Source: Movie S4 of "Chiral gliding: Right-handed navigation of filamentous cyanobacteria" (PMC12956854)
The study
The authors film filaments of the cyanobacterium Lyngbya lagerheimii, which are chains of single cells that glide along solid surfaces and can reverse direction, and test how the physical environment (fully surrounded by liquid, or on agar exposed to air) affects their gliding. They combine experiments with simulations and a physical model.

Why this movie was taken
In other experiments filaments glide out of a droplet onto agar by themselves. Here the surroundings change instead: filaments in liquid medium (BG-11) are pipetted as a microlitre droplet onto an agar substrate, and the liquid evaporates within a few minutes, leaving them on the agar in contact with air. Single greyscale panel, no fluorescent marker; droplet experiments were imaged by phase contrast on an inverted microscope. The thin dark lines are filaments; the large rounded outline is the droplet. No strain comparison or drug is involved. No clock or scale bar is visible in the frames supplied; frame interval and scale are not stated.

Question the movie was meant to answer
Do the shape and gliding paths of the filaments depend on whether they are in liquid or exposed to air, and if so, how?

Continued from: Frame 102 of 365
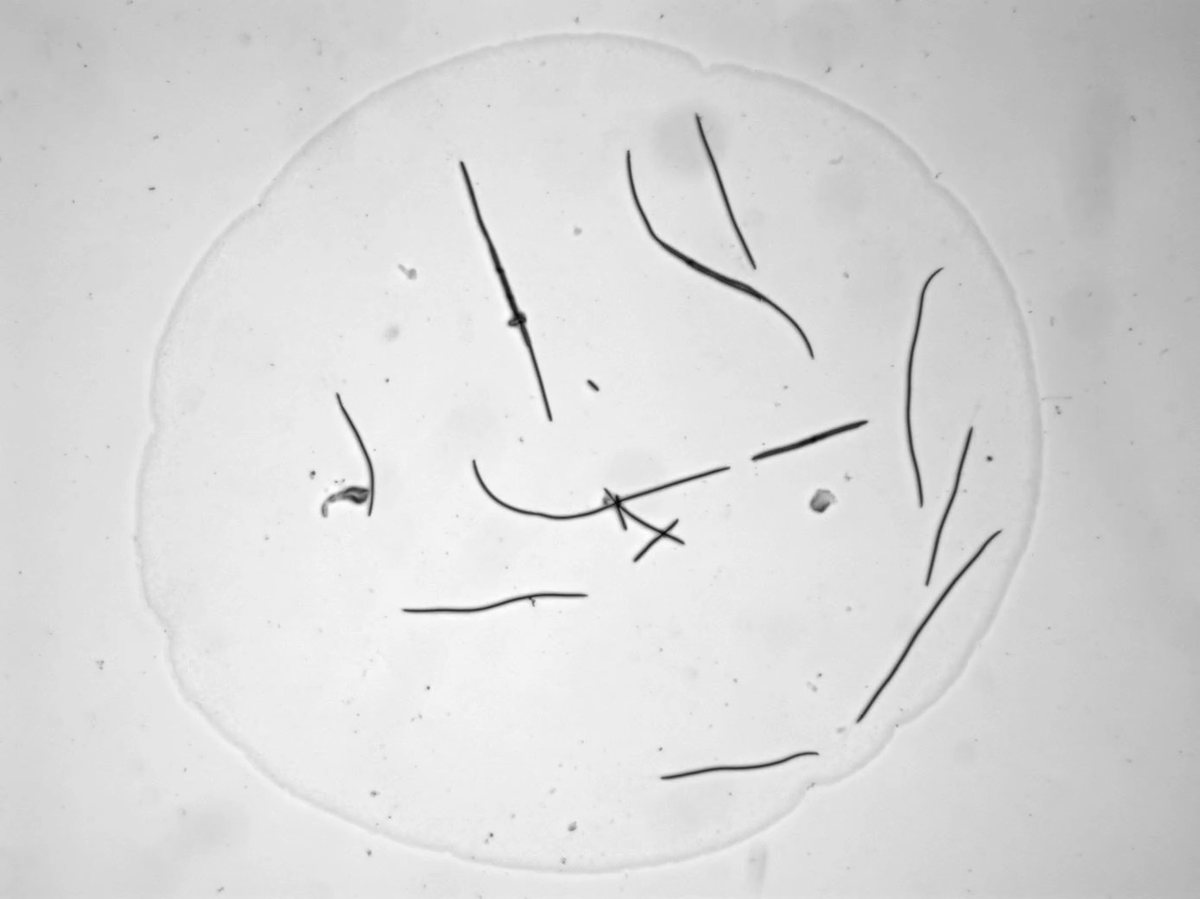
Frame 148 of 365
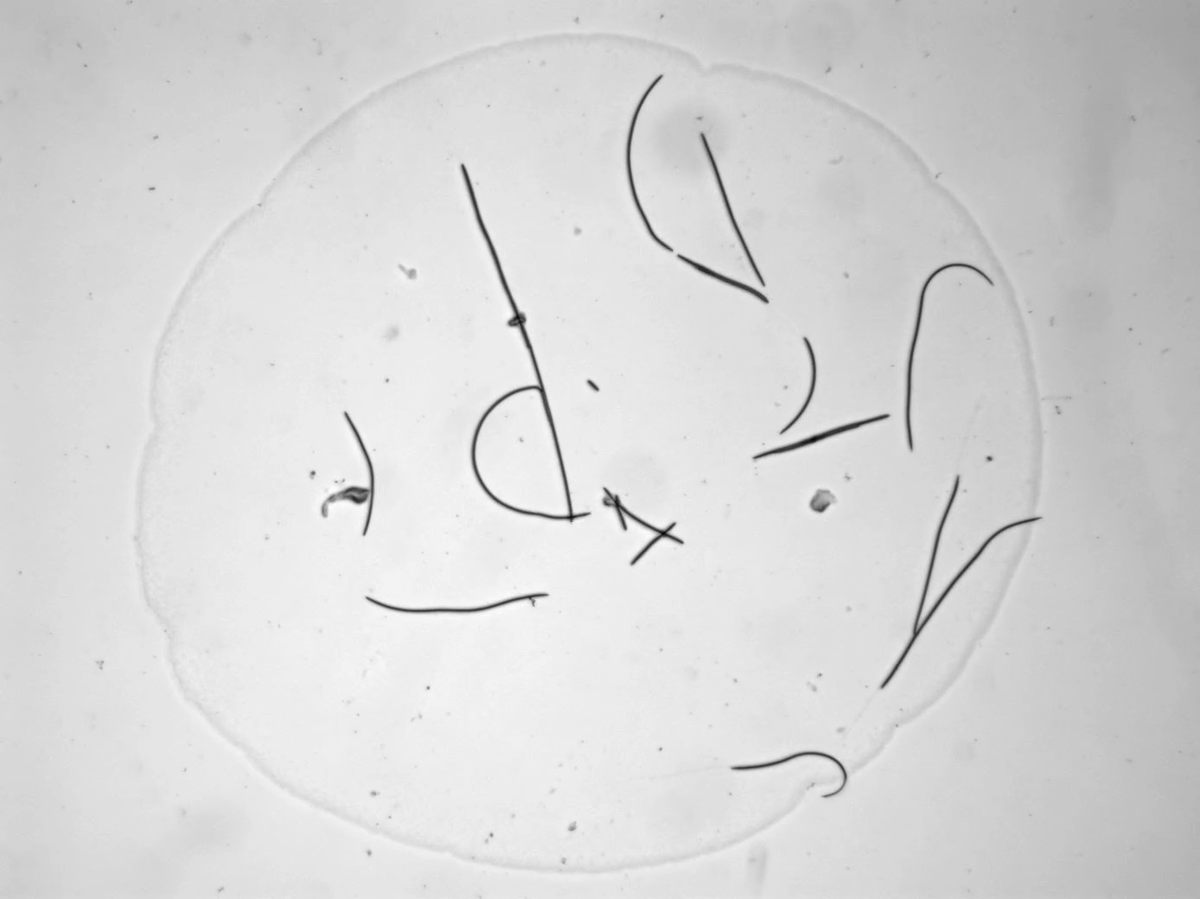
Exposed to air, the filaments now turn as they glide, and with a consistent handedness: nearly every leading tip that curves veers clockwise in this view, while the body follows through the same bend. The hooked filament becomes almost a semicircle, and filaments near the old rim develop hooks too. Shared handedness in separate filaments points to an intrinsic bias, perhaps chiral surface structures or axial rotation that steers the free tip. Capillary confinement would then preserve each turn as a curved path. Faint lines behind some tails may be slime or tracks in the wet film.

The central bundle comes apart lengthwise: one filament leaves from each end, leaving a short, thick remnant, which confirms partners gliding in opposite directions. The hooked filament also slides free of the short filaments without dragging them, then meets the near-left bundle's advancing filament with little sideways displacement.

The single filament beside the central bundle and the left-hand filament both reverse again without visible filament contact at their leading tips, so contact is not required.

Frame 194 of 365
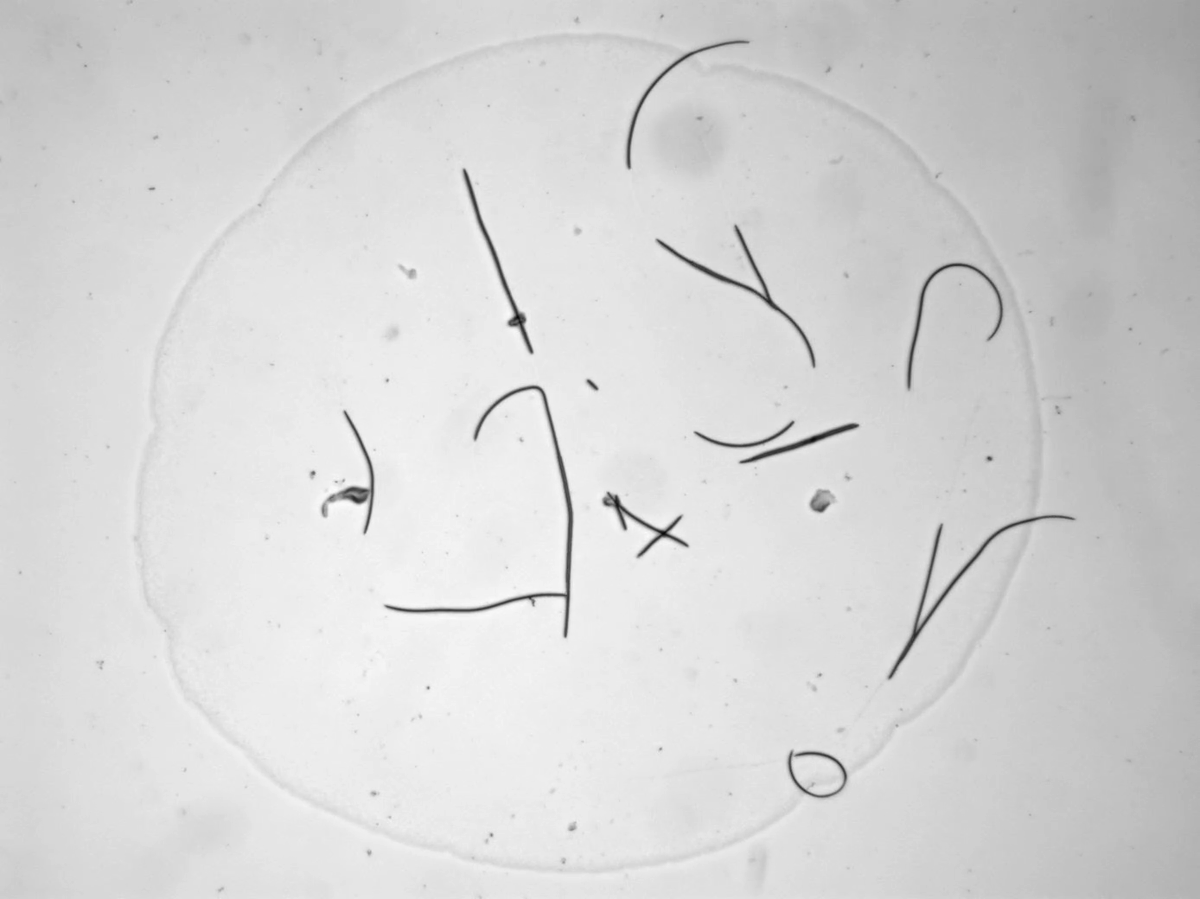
The exposed filaments keep gliding along clockwise curves, and when two meet, one often turns to run along the other. The hooked filament's tip reaches the near-left filament, turns sharply and seems to follow it, while its tail runs around the same arc. Near the central bundle, the adjacent single filament joins the short remnant, slides past it and curves clockwise, so contact need not trigger reversal. Shared menisci or slime probably promote this alignment.

The near-left bundle has separated lengthwise. Its advancing partner makes a bend that stays in place while the body passes through it, strong support for axial motion with little sideways slip. Two filaments to its left back up, reverse without a visible encounter, and return along nearly their own tracks.

One rim filament curls until its tip nears its own tail, making an almost closed loop, as a persistent turning bias would produce. Others cross the old rim onto agar the droplet never covered, so the dried edge is no barrier.

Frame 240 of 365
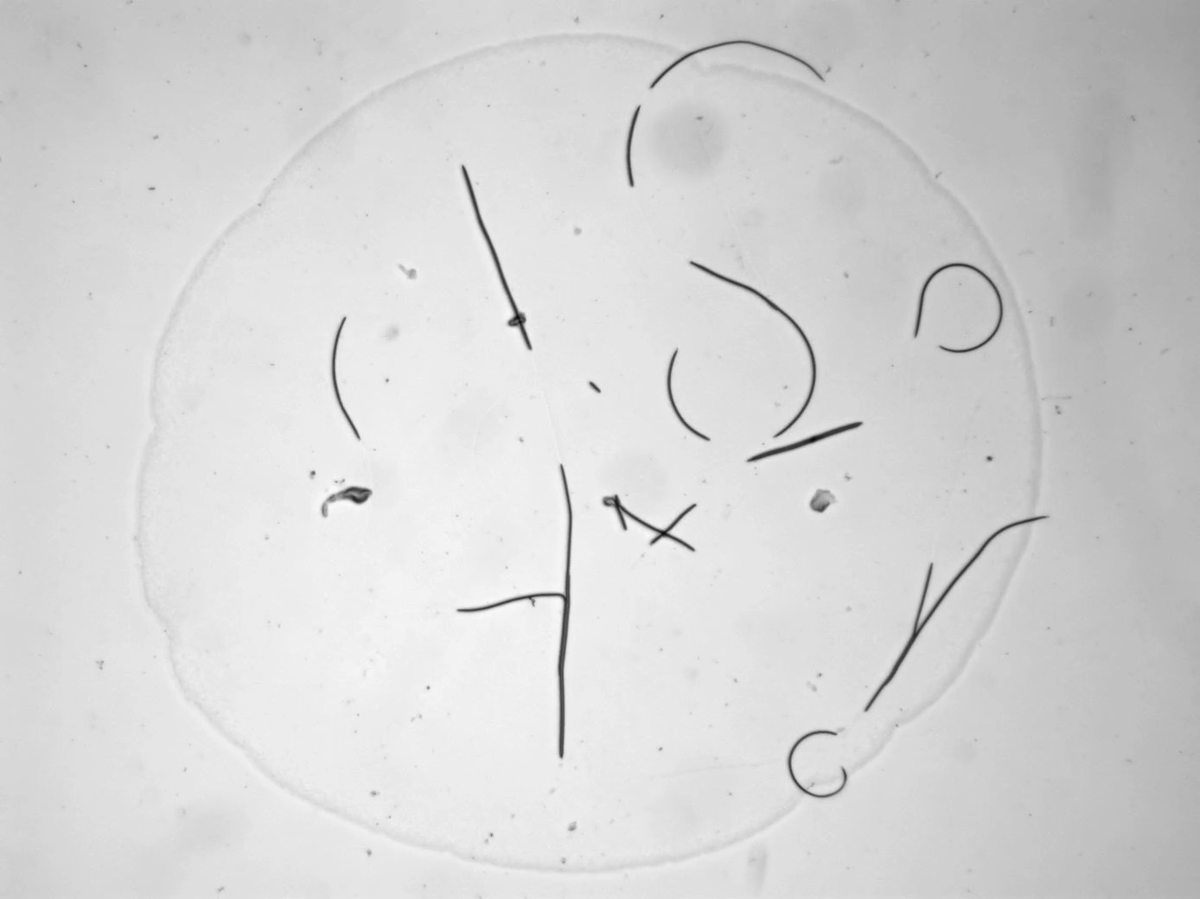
Once in air, the filaments keep circling clockwise on fixed tracks, and they increasingly share those tracks. The hooked filament drains through its sharp bend, which barely shifts until the tail clears it, leaving a faint line that may be slime or a groove in the wet film. It runs beside the advancing partner from the near-left bundle. The filament that lay below that bundle, and had earlier backed up and returned, now meets this pair from the side, turns sharply at the junction and runs the same way alongside, as expected if menisci or slime align them.

A short filament leaves the bundle below the upper rim, curves clockwise and enters almost the same path as the arc ahead. Trail following is possible, but a shared turning bias could produce the same route. One partner stays behind almost without moving, and the neighbouring single filament glides past it the opposite way, its tail drawn sideways onto the shared track.

The two loops show persistent turning: one nears closure, while the other keeps circling as its tip passes outside its former tail track, without spiralling inward. The filament that crossed the right rim reverses without visible contact and backs along its curve. Even the small crossing filament shuttles lengthwise while barely dragging its partner, unlike in liquid.

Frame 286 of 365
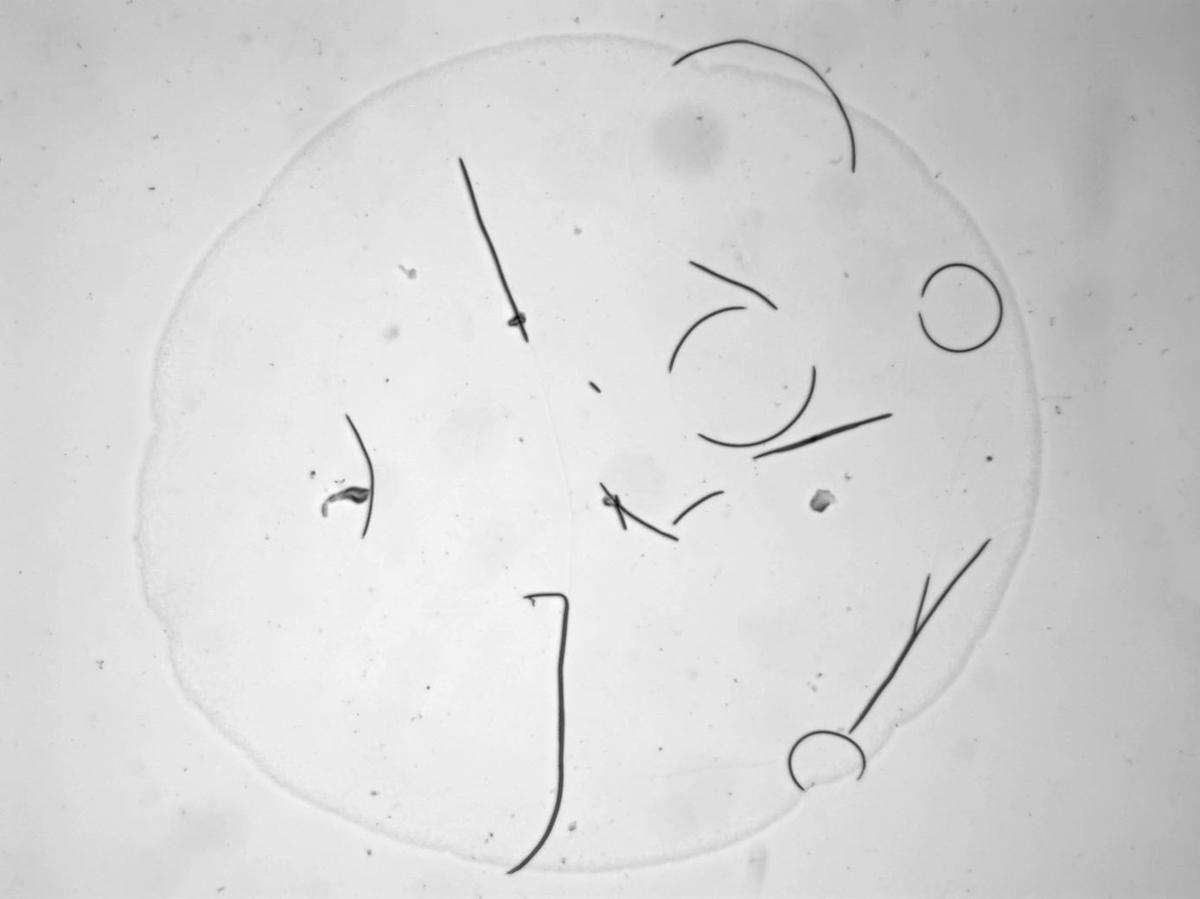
The turning bias survives reversal, so whichever end leads in air steers clockwise. The left-hand filament backs along its earlier curve, then its new leading tip veers the opposite way in space, making a passing S that its body follows. That is still a clockwise turn for that direction of travel, fitting chiral propulsion or axial rotation better than a permanently bent tip.

The lower filament keeps draining through its fixed sharp bend, behind the hooked filament and the near-left partner, which run side by side; their shared front curves clockwise to the old rim. Elsewhere, two separate arcs circle on nearly the same ring, and the short filament near the upper rim catches the arc ahead and follows it end to end. A shared bias, residual tracks or menisci could each produce this.

The right loop nearly closes as its straight tail is drawn into the circle. The small crossing filament glides free without swinging its partner sideways, and a thick bundle lengthens as partners slide apart. All this supports axial motion with strong lateral restraint.

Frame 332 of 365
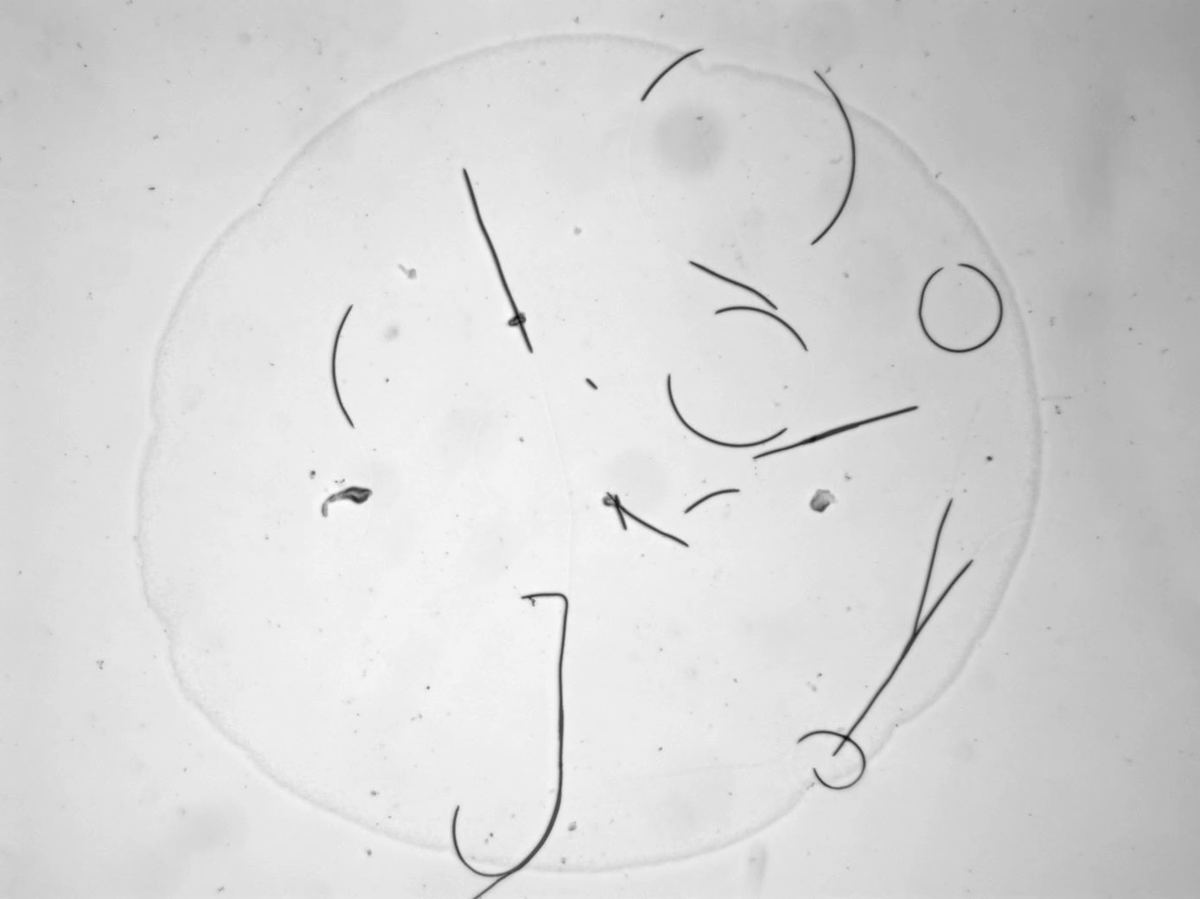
In air, reversal now breaks up the files that alignment had built. Near the upper rim, the short filament behind the long arc stops following and backs along the curve it came by, while the leader keeps circling clockwise. The side-by-side pair splits at the old rim: one partner curls clockwise, while the other runs nearly straight out of view, so the turning bias varies. A tail first drains through the sharp bend, then refills it along the same track, as expected if sideways slip is strongly resisted.

The right loop's tip now chases its own tail at a nearly constant gap, and two arcs circle one ring at similar speeds, so whole chains can sustain fixed curvature. The smaller loop's front turns tighter, correcting my view that it does not spiral inward. A neighbour's tip crosses this loop without visibly dragging it sideways, unlike contacts in liquid.

A short central filament runs along its partner, then backs away; contact could have triggered that reversal, but the upper filament's shows no obvious new encounter.

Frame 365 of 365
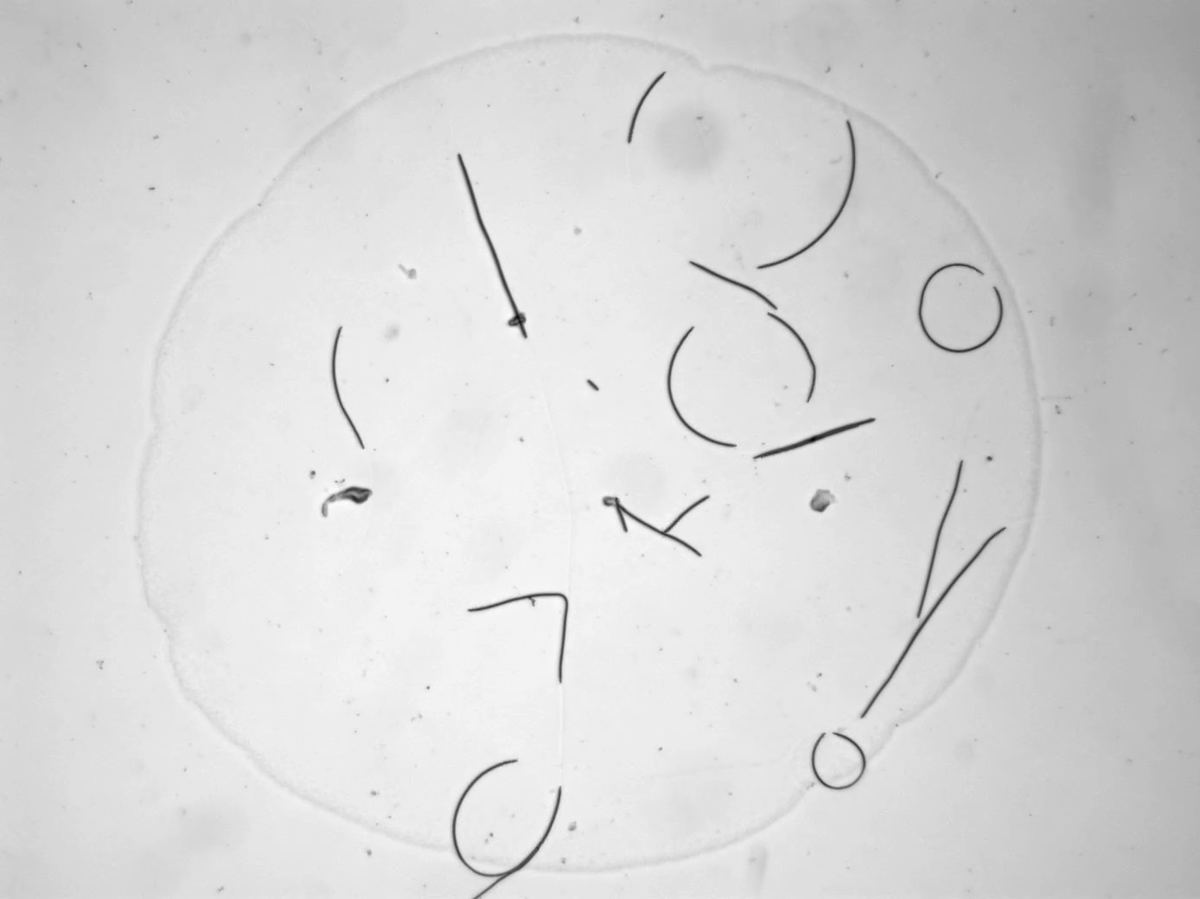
In air, reversals keep redirecting the filaments along their axes without returning them to the sideways bending seen in liquid. Two filaments leave their shared lower track in opposite directions: one backs through the fixed sharp bend, while the other curls clockwise at the old rim. A faint line remains between them, perhaps slime or a groove.

The right loop rotates in place with its tip-to-tail gap preserved. The smaller loop draws in its tail and nearly closes, while the neighbour crossing it backs out without dragging it. The left-hand filament reverses without visible contact. The short central filament also reverses, then meets its partner, again with little sideways displacement. The upper short filament keeps backing counterclockwise, so retracing a track can probably override the clockwise bias. A thick bundle shortens as partners slide into overlap.

Together these frames support a change in mode: weak lateral restraint in liquid lets contacts bend and swing filaments, whereas air exposure favours axial gliding and lasting curves. Capillary confinement is a likely cause, but meniscus forces were not measured here.

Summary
Each Lyngbya filament is a flexible chain of cells that pushes along its own axis, resisted by bending stiffness and surface drag. In liquid (frames 1 to about 40), single filaments stayed nearly straight and mostly moved little. Bundled partners stuck, slid, peeled and rejoined, so bundles repeatedly bent, whipped sideways and straightened (frames 12–38), and filaments in contact swung one another around.

The droplet thinned steadily from the start. The widest swings died away near frame 40, while the bundles were still immersed. The liquid front then crossed the filaments between about frames 43 and 60. Splayed tips zipped together, the remaining small sideways shifts stopped, and clear lengthwise gliding began after a slow start. Bundles separated along their length as partners left in opposite directions (102–194). Leading tips mostly veered clockwise and bodies followed the same track, giving hooks, arcs, a sharp bend that stayed in place while filaments passed through it, and near-closed loops (148–365). Filaments also aligned on meeting, reversed, and retraced their tracks. Capillary forces in a residual film probably resist sideways slip while allowing axial gliding.

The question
Yes: shape and path changed with the surroundings, though the movie answers only partly how and why. The same filaments were nearly straight or elastically bent in liquid (1, 15, 30), but after exposure they formed lasting curves, semicircles and loops (148, 365). Paths changed from sideways swinging to gliding along fixed tracks, with little dragging at contacts (102–365). The loss of sideways slip as the front passed, and the lasting curves that followed, support an effect of air exposure. In another movie of the study (S2), filaments curve outside a persisting droplet, and one gliding back in becomes straight, so the effect is not just ageing or drying.

This movie cannot isolate capillary confinement. It shows one droplet and one direction of change, meniscus forces were not measured, drying also concentrates the medium, and the swings faded before the front arrived. Single filaments moved so little in liquid that their free gliding paths there are poorly sampled.

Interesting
1. Leading tips turn mostly clockwise, and the bias persists when the other end leads. Axial rotation is the leading explanation: another movie of the study (S6) shows a filament turning about its long axis as it glides, and rotation and translation are coupled in another filamentous cyanobacterium (PMC12286601). A rotating filament held on the agar could roll its tip to one side. I am confident of the bias, less so of its cause here, where rotation cannot be seen; some filaments ran straight or backed counterclockwise along old tracks. Tracking surface-bound beads during turning, checking image orientation and comparing motility mutants would test it.

2. Bundle partners adhere reversibly and slide, and in air they can leave in opposite directions. Internal shear could therefore power the whipping in liquid. Rolling of bent bundles could do the same, since free tips changed sides as the bend reversed, and a lone filament gliding on the bottom of a Petri dish (Movie S1) also reverses a slight bow. Opposite departures are clear, but the cause of the whipping is open. Faster imaging of labelled partners, or separating bundles before filming, would test it.

3. Filaments enter one another's paths and retrace their own, sometimes beside faint lines. In another species under agar, lone filaments mostly stayed in such tracks (PMC12286601). Slime or grooves may guide them here, but a shared turning bias or menisci could do the same, so confidence is low. Staining polysaccharide, and placing new filaments on cleaned or erased tracks, would separate these explanations.

